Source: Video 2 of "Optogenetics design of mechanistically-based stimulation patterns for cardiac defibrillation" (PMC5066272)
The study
The authors build a fast wide-field macroscope that maps electrical activity in whole, isolated, perfused mouse hearts while a scanned blue laser can stimulate chosen places through the light-gated channel Channelrhodopsin-2 (ChR2). They use it to study heart rhythm and ventricular tachycardia.

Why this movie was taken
It belongs to a comparison of point stimulation by a contact electrode and by blue light, both at the apex, in ChR2-expressing hearts. From the order of the videos this is most likely the electrode case, but the caption does not say so. The heart is stained with the red-shifted voltage dye di-4-ANBDQPQ, and contraction is blocked with blebbistatin. Single panel: fractional fluorescence change (ΔF/F0), with baseline in cyan and electrical activation in red, without spatial or temporal averaging. Recorded at 2,000 frames per second, 0.5 ms per frame; the printed clock runs from 0.0 to 75.0 ms. No scale bar; a pixel is about 0.1 mm.

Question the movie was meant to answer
After a point stimulus, where and when does the voltage signal change across the heart surface?

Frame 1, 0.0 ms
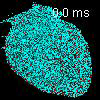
The ventricular muscle is at rest between beats, its myocytes polarized and excitable. In this isolated, perfused mouse heart, those cells normally hold about -80 mV through inward-rectifier potassium current. Depolarization to threshold opens Nav1.5 sodium channels, and current passing through connexin-43 gap junctions brings neighbouring cells to threshold in turn. In a normal beat, the impulse runs from the sinoatrial node through the AV node and His-Purkinje network, which excites both ventricles almost together. A point stimulus at the apex bypasses that entry route, so activation should have to spread from the apex through working myocardium, perhaps helped by Purkinje fibres if it engages them. These myocytes also carry ChR2, but the stimulus here is probably the contact electrode.

Di-4-ANBDQPQ in the surface membranes reports voltage, and blebbistatin blocks myosin, so the muscle can fire without contracting and signal changes should mainly reflect voltage.

At 0.0 ms the dye reads near baseline from the base to the probable apex, the rounded end opposite the irregular basal tissue, with no coherent depolarized patch. Scattered activated-looking pixels, somewhat commoner toward the apical half, are most likely noise in unaveraged data; a wavefront should recruit adjoining cells together.

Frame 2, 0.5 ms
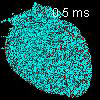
The ventricles are still at rest half a millisecond later: the dye stays near baseline from base to apex, and no group of adjoining myocytes has depolarized together. The scattered activated-looking points have not stayed put. Most of those at 0.0 ms are gone and others have appeared elsewhere, which strengthens the reading of noise. A mouse ventricular myocyte that fires normally stays depolarized for several milliseconds or more, so it could not return to rest in one frame.

The points remain commoner over the apical half and one lateral side, probably because weaker dye fluorescence there makes fractional noise larger.

This quiet does not show whether the stimulus has been delivered. Ventricular muscle typically conducts at roughly 0.3 to 0.7 mm/ms, so a newly captured site would span only a few pixels after 0.5 ms and could be hidden in the noise.

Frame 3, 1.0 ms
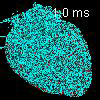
The ventricles remain at rest at 1.0 ms, with no group of adjoining myocytes depolarized at the apex or elsewhere. The isolated activated-looking points have again reshuffled. Their bias toward one lateral side is weaker here, but they are still about one and a half times as common over the apical half, as weaker dye signal there would produce in fractional data. A few lie along the heart's edge, where dye signal is probably weak too, but they form no growing patch.

The silence is now slightly more informative. Had apical muscle been captured at 0.0 ms, conduction at typical speeds could have carried the front about 0.3 to 0.7 mm from the site. Either the stimulus has not yet come, or the local membrane is still charging toward sodium-channel threshold, or the response is too small to see. The last remains possible because the dye collects light from beneath the surface as well, and mixing cells at different stages of firing blurs the upstroke over several frames.

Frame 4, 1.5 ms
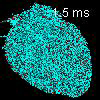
The ventricles are still at rest at 1.5 ms. The activated-looking points have reshuffled again, including those along the apical half and its margin, and no cluster of neighbouring myocytes has held or enlarged its signal from the previous frame. The irregular basal tissue shows no coherent activation either, so nothing here suggests a beat arriving from above.

Capture right at 0.0 ms is now harder to defend: at the typical speeds given earlier, a front would have reached about 0.5 to 1 mm from the electrode, enough to form a connected patch several pixels across, unless the capture site faces away from the camera. More probably, the stimulus has not yet come, or the cells under it have not reached sodium-channel threshold. A small subthreshold depolarization confined to the electrode site would be lost in this unaveraged noise, so the frame cannot separate the two.

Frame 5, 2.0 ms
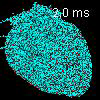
The ventricles stay at rest at 2.0 ms, with the dye near baseline from base to apex. Somewhat more activated-looking points lie in the mid-ventricular wall toward one lateral side, but baseline pixels separate them and they do not build on points from the previous frame. Myocytes coupled by gap junctions should depolarize as a connected patch, so this loose scatter is most likely noise; it would matter only if the same region filled in over the next few frames. The apex shows no such patch either.

A front launched at 0.0 ms should by now have travelled roughly 0.6 to 1.4 mm, so immediate capture on the visible surface is unlikely. The simplest guess is that the clip opens with a short stretch of diastole before the stimulus, although a delayed capture or one on the hidden side would look the same.

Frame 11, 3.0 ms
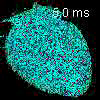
The ventricles are still at rest, and the printed clock now reads 5.0 ms, so this interval covers 3 ms of continued diastole. The loose cluster of activated-looking points in the mid-ventricular wall at 2.0 ms did not fill in, which supports reading it as noise; the points scattered there now are again separated by baseline.

A front launched from the apex at 0.0 ms would by now have covered about 1.5 to 3.5 mm, or 15 to 35 pixels, a large part of the ventricles. Capture on the hidden side near the apex should also have begun wrapping into view, so delayed capture or a stimulus not yet given is the better explanation.

The heart's rim looks duller around both apex and base, probably from video compression, since an apical wave would not appear at both ends together. A few darker pixels at the apical margin could be early depolarization, but only persistence and growth would show it.

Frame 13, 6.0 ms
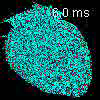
The ventricles remain at rest as the printed clock goes from 5.0 to 6.0 ms, with the dye near baseline from base to apex. The darker pixels at the apical margin have not become a connected depolarized patch. If they had been a captured focus, sodium current and gap-junction coupling should have pushed its front out by another 0.3 to 0.7 mm, or 3 to 7 pixels. Instead, the apex shows baseline mixed with a few separate activated-looking points, so those darker pixels were probably noise or compression. The heart's rim is as bright again as the interior, which also favours compression for its earlier dullness.

More points lie over the apical half and along both lateral edges, but most are single and new, as unaveraged noise would be. A focus only a few cells wide at the apex could still be hidden among them. The simplest reading is continued diastole, with the stimulus not yet given or not yet having captured the muscle.

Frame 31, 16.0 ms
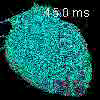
The apical myocardium is probably beginning to fire. At the printed 15.0 ms, activated-looking pixels crowd together over the apex, roughly 3 mm across by 1.5 mm deep, while the rest of the ventricles and the base stay at baseline. This is the first grouping that resembles coupled myocytes rather than single-pixel noise. A fainter cluster lay at the same apical margin at 13.5 ms, so the change seems to have arisen within the last 2 to 3 ms, after continued diastole through about 12 ms.

An apical stimulus would bring the cells there to sodium-channel threshold, and gap-junction current would then recruit their neighbours outward. The still-mottled signal fits an upstroke blurred by cells at different depths firing at slightly different times. Video compression gives the patch its straight upper edge, so that edge does not mark the wavefront. Persistence and spread toward the base would confirm capture. Compression probably also explains why the speckle elsewhere faded and briefly returned at 12.0 ms.

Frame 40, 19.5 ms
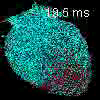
The apical myocardium has fired, and the excitation is now spreading toward the base, which confirms the earlier suspicion of capture. From the printed 15.0 to 19.5 ms the apical patch persists and grows: densely activated pixels advance roughly 1.5 mm up the ventricle, with looser ones another millimetre or so ahead, while the base and the opposite lateral wall remain at baseline. That suggests about 0.3 to 0.6 mm/ms, in the range for working myocardium, where sodium current in each cell drives the next through gap junctions.

A normal beat can also break through near the apex, but His-Purkinje delivery would usually activate the surface faster and from several sites, so a single slow apical front fits point stimulation better. The front is a gradient of mixed pixels, probably from noise plus upstrokes blurred across depth; its straight lateral edge is compression. Duller pixels at the apical tip are not evidence of repolarization.

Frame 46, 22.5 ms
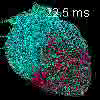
The apex-to-base wave keeps recruiting ventricular muscle. From 19.5 to 22.5 ms, dense activation advances roughly 1.5 mm up the wall, and looser activated pixels now reach about mid-ventricle or beyond. Excitation also extends a similar distance around the apical margin toward the other lateral wall, from a small patch already there at 19.5 ms. The base and most of that wall remain at rest. Compression blocks limit precision, but about 0.5 mm/ms shows no clear slowing, as expected if the muscle ahead is fully excitable and each firing cell supplies enough gap-junction current to bring its neighbours to threshold.

No separate basal focus has appeared, which further favours a single apical source over His-Purkinje delivery, though Purkinje help below the surface cannot be excluded. The front probably travels faster along the fibres than across them, but its block-shaped borders prevent measuring that. Muscle behind it stays mottled rather than returning uniformly to baseline, so repolarization is not evident.

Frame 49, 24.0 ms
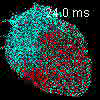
The wave now holds roughly 60% of the visible ventricles and is still recruiting resting muscle toward the base. Since 22.5 ms the front has advanced about 0.7 to 1 mm across the mid-wall and both lateral walls, or about 0.5 to 0.7 mm/ms, so conduction shows no sign of failing. The border is now a slanting gradient across the long axis, which confirms that the earlier straight edges were compression; part of the apparent gain may be this cleaner picture.

The front runs ahead along one lateral margin, while adjacent mid-wall muscle still rests. Most of this slant needs no special pathway: the resting muscle is simply farther from the apical focus, and distance at about 0.55 mm/ms places the front within roughly a millisecond of where it is. Fibre direction, through slower conduction across fibres than along them, or a wave from the hidden side could account for the remainder. The apical tip looks mixed nearly 9 ms after firing, but its average dye signal is still at about 95% of its own peak. Its cells are therefore still depolarized, and the mixture reflects a smaller, noisier signal there rather than visible recovery.

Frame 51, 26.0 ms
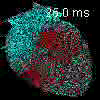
The wave is still recruiting resting muscle toward the base, and the lagging mid-wall is now beginning to fire. The printed clock reads 25.0 ms, so this interval covers only 1 ms. Dense activation has moved roughly 0.5 to 0.8 mm across the central wall, and muscle beside it that was mostly at baseline is now mixed, as expected when depths fire at slightly different times. About 70% of the visible surface has now fired. That fits the earlier conduction speed, although compression blocks hide the exact border. Along the lateral margin where activation was already ahead, the gain is small. The base stays mostly at baseline, so gap-junction current from the advancing front remains the likely trigger, with no sign of a separate basal source in the ventricle.

The apical tip appears to show fewer activated pixels about 10 ms after it first fired, but its average dye signal has fallen by no more than about 5% from its own peak. The grey block beside it has lost its voltage coding to compression. Apical muscle is therefore still strongly depolarized, with recovery barely begun if at all.

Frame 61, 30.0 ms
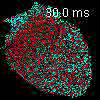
The wave has now taken nearly all of the visible ventricular surface, and the muscle it excited first has only just begun to repolarize. From the printed 25.0 to 30.0 ms, the front swept through the lagging lateral wall and upper mid-wall, covering about 2 to 2.5 mm at roughly 0.4 to 0.5 mm/ms, still without a separate ventricular focus. Crossing the surface has taken about 15 ms. In another recording from this study, apparently of the same heart in the same view, excitation spreads over the surface in about 6.5 ms from a broad early region, as His-Purkinje delivery could produce. Cell-to-cell conduction therefore probably dominated here.

A basal corner remains near baseline. It may be the last ventricular muscle to fire, or atrial tissue, which the fibrous annulus insulates.

Activation is now densest toward the base, while the apical half is mixed with baseline pixels. Little of that gradient is recovery: the apical and mid-wall signals have each fallen less than a fifth from their own peaks, whereas the later-firing muscle reaches a peak about a third higher than the apex ever did. Differences in dye signal across the heart probably contribute. The small early fall could be transient outward potassium current starting repolarization.

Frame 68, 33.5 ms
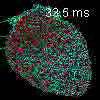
The ventricles have passed the peak of the beat and are starting to repolarize, but most of the depolarization remains. Between 30.0 and 33.5 ms the densely activated region shrinks toward the basal part of the late-firing lateral wall. That retreat looks like a trailing edge, yet the muscle it leaves is not back at rest: apical and mid-wall signals slip only from about 85% to about 70% of their own peaks. The late-firing wall peaks near 32 ms, then drops to nearly 90%. The dense patch therefore marks the last and tallest peak, while earlier muscle sits at a lower but still depolarized level.

This fits the mouse action potential, in which fast transient outward potassium current cuts the spike early as sodium channels inactivate, leaving a slower tail. Compression dulls the whole heart after 30.0 ms, but the fall is also present in regional averages. The basal corner shows no clear wave, only a weak and noisy rise as neighbouring ventricle peaks, so it may be atrial tissue or ventricle with poor dye signal. No new apical focus appears, so there is no sign of re-entry.

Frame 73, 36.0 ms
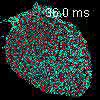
The last-fired muscle loses its early spike, and the whole ventricle is left at a similar, still substantial level of depolarization. From 33.5 to 36.0 ms the patch near the base and late-firing lateral wall thins and breaks up, falling from nearly 90% to about 70% of its own peak. The apical half and mid-wall ease only from about 70% to 60 to 70%, so no coherent patch stands out.

The activated-looking points all over the heart at 36.0 ms are not a second beat, since they appear everywhere within 0.5 ms, far too fast for conduction. A compression refresh made them visible, but they are not just noise: about 13% of the heart is coded activated, against 1 to 2% in equally sharp frames before the beat. Most myocytes are therefore probably partly depolarized and refractory.

The apex is as depolarized as the base although it fired some 12 ms earlier. Muscle near the stimulus is probably held up by current from later-firing neighbours, while muscle at the wave's end repolarizes sooner. In paced rat hearts, action potentials likewise shorten with later activation, which evens out recovery [PMC3792354].

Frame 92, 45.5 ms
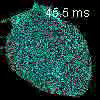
The ventricles are about halfway through repolarization, and nothing has re-excited them. Between 36.0 and 45.5 ms the activated-looking points thin out over the whole heart, and the average signal falls from about three quarters to about half of its overall peak. The mid-wall and late-firing wall pass half of their own peaks at about 42 ms and the apical region at about 46 ms. Recovery therefore does not follow the activation order: muscle that fired some 12 ms apart repolarizes within about 4 ms, and the apex, first to fire, is the slowest to reach half. Cells near the stimulus hold depolarization for roughly 30 ms to that level and cells at the wave's end for about 14 ms. Electrotonic current across gap junctions is the likely equalizer, with slower potassium currents drawing down the tail.

At about 0.5 mm/ms a new front could have crossed nearly 5 mm in this interval, yet no connected patch grows or moves. Re-entry needs a circuit longer than speed multiplied by refractory time. With the roughly 45 ms refractory period measured in perfused mouse ventricle [PMC4774402], that is over 20 mm, a very large path for a heart about 10 mm long.

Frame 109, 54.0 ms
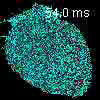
The ventricles have moved closer to rest without reaching it, and no second beat has started. At 54.0 ms the image regains the crisp speckle it had at 36.0 ms, yet activated-looking points are now very sparse. Because these two frames are equally sharp, the loss is real repolarization rather than compression. Sparse points do not mean full recovery, however: the average dye signal still holds about 30% of its peak over the apical half and mid-wall, and about 23% over the wall that fired last. Slower potassium currents are probably drawing down this late tail, most slowly at the apex.

Activated-looking points become somewhat commoner around 48.0 to 48.5 ms, with small groups near the apex and in the basal tissue, but they do not last. Neither a ventricular nor an atrial action potential is that short, so this is flicker around a compression refresh. The few paired points near the apex at 54.0 ms have not grown from an earlier patch.

Apical cells are about 39 ms past firing and basal cells about 26 ms. Both intervals are shorter than the roughly 45 ms refractory period reported for mouse ventricle [PMC4774402], so much of the muscle may still be refractory, and only a second stimulus could show which region recovers first.

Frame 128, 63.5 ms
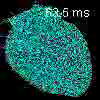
The ventricles are still finishing repolarization through this interval, with no second beat. The average dye signal falls from roughly 30% to just under 20% of peak: about 18% remains over the apical half and mid-wall, and about 12% over the wall that fired last. This slow tail is drawn down everywhere together, as late potassium currents would do, and is too small to show as an activated patch.

A loose group of activated-looking points appears along one lateral wall at 57.0 ms, but it has largely gone by 59.0 ms without spreading. At about 0.5 mm/ms, a real focus should have recruited roughly a millimetre of neighbouring muscle by then, so this was flicker. The points in the central wall and near the apex at 63.5 ms are similarly scattered.

The last-firing basal cells are about 35 ms past their upstroke and the apex about 48 ms, against a reported mouse refractory period near 45 ms [PMC4774402]. Apical sodium channels have probably recovered, while basal muscle may not be fully excitable yet. The quiet therefore shows no propagating afterdepolarization or re-entry, but not that all the tissue could have sustained one. The absence of a sinus beat is unsurprising, since isolated mouse hearts commonly beat only every 120 to 200 ms.

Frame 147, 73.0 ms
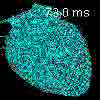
The ventricles are close to rest at 73.0 ms, with no second beat. The average dye signal is down to about a tenth of its peak, with roughly 13% left over the apical half, 8% in the mid-wall and only a few percent over the wall that fired last. Repolarization is therefore all but complete where activation ended, and lags slightly where it began.

Small groups of activated-looking points appear near the apical margin at 66.5 and 68.0 ms, but by 70.0 ms they have broken up without recruiting their neighbours. Coupled, excitable myocytes should have carried a real focus about a millimetre in that time. These points favour the apical half, as they did before the stimulus, so noise on weaker dye signal probably explains much of the bias. The small depolarization still lingering at the apex could add to it.

The apex is about 58 ms past firing and even the last basal cells about 45 ms, close to the refractory period reported for mouse ventricle [PMC4774402], so most of the muscle has probably regained excitability. The record fits one captured beat, a single apex-to-base wave and recovery without re-entry on the visible surface.

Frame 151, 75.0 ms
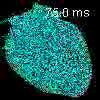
The ventricles end the record nearly at rest, with no second beat; the dye level averages within about a tenth of the peak signal above baseline. Activated-looking points group loosely near the apical tip and in the upper mid-wall at 74.5 ms. Half a millisecond later the apical group has dispersed and the mid-wall points are thinner and still separated by baseline. A firing myocyte could not repolarize that fast, so this is probably the same noise. A focus starting in the last frame or two would be too small to recognize.

The visible voltage change therefore began at the apex at about 13.5 to 15 ms and reached the base by about 30 ms, as one gap-junction-coupled wave should. It fell to half nearly everywhere at about 42 to 46 ms and decayed slowly to the end, so recovery was much more synchronous than activation. The movie does not mark the stimulus, so it gives no capture latency. It also cannot tell electrode from light: once sodium current sustains the wave, both should propagate similarly.

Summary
Ventricular myocytes share current through gap junctions, so each firing cell can bring its resting neighbours to sodium-channel threshold. A point stimulus can therefore start a beat without the His-Purkinje entry route. Here the dye shows muscle near rest until about 13 ms. The apex depolarizes at about 13.5 to 15 ms, and the front then moves toward the base at roughly 0.55 mm/ms. It holds about 60% of the visible ventricles at 24.0 ms and nearly all by 30.0 ms, crossing in about 15 ms. Another recording from this study, apparently of the same heart, is crossed in about 6.5 ms from a broad early region, so this slow single wave fits cell-to-cell conduction, although hidden Purkinje help is possible.

Recovery does not retrace the wave. The dense signal leaves the base by about 36 ms, but about three quarters of the peak signal then remains across the whole heart. Each region falls to half of its own peak at about 42 to 46 ms, the apex last, and roughly 30% remains at 54.0 ms and a tenth at the end. Transient outward potassium current probably cuts the early spike and slower potassium currents the tail. No second beat follows through 75.0 ms.

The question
The movie answers the question well at coarse scale. Where: activation starts at the apex (first clear patch at the printed 15.0 ms), climbs at 19.5 and 22.5 ms, slants across mid-ventricle at 24.0 ms and reaches the late-firing basal wall by about 28 to 30 ms. When: regional averages place the front to about a millisecond, although noise and compression blur single frames. Distance from the apex alone accounts for over 90% of the variation in activation time. The stimulus is not marked, so latency cannot be measured. The hidden surface is unseen, and electrode cannot be told from light.

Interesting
1. Muscle that fired about 12 ms apart repolarizes within about 4 ms (42 to 46 ms). Apical cells take about 30 ms to fall to half of their peak and late basal cells about 14 ms. Electrotonic current probably holds up the first cells and hurries the last, as reported in paced rat hearts [PMC3792354]. Moderate confidence, since colour coding and compression distort the signal shape, although a companion apex-to-base recording shows the same pattern. Test: analyse raw averaged beats, then pace from the base; the gradient should reverse.

2. One basal lateral wall lags (24.0 to 30.0 ms). It is also the wall farthest from the apical focus, and in the faster beat of the other recording much of it fires early, so the lag probably reflects distance rather than slow tissue. A remainder of about 1 ms could be fibre direction, Purkinje help or hidden-side arrival. Test: panoramic mapping with fibre imaging and several pacing sites.

3. A basal corner stays near baseline while the neighbouring ventricle fires (30.0 to 36.0 ms). It may be atrium insulated by the fibrous annulus, or ventricle with weak dye signal. Low confidence, as its signal is small and noisy. Test: an atrial electrogram and atrial pacing.

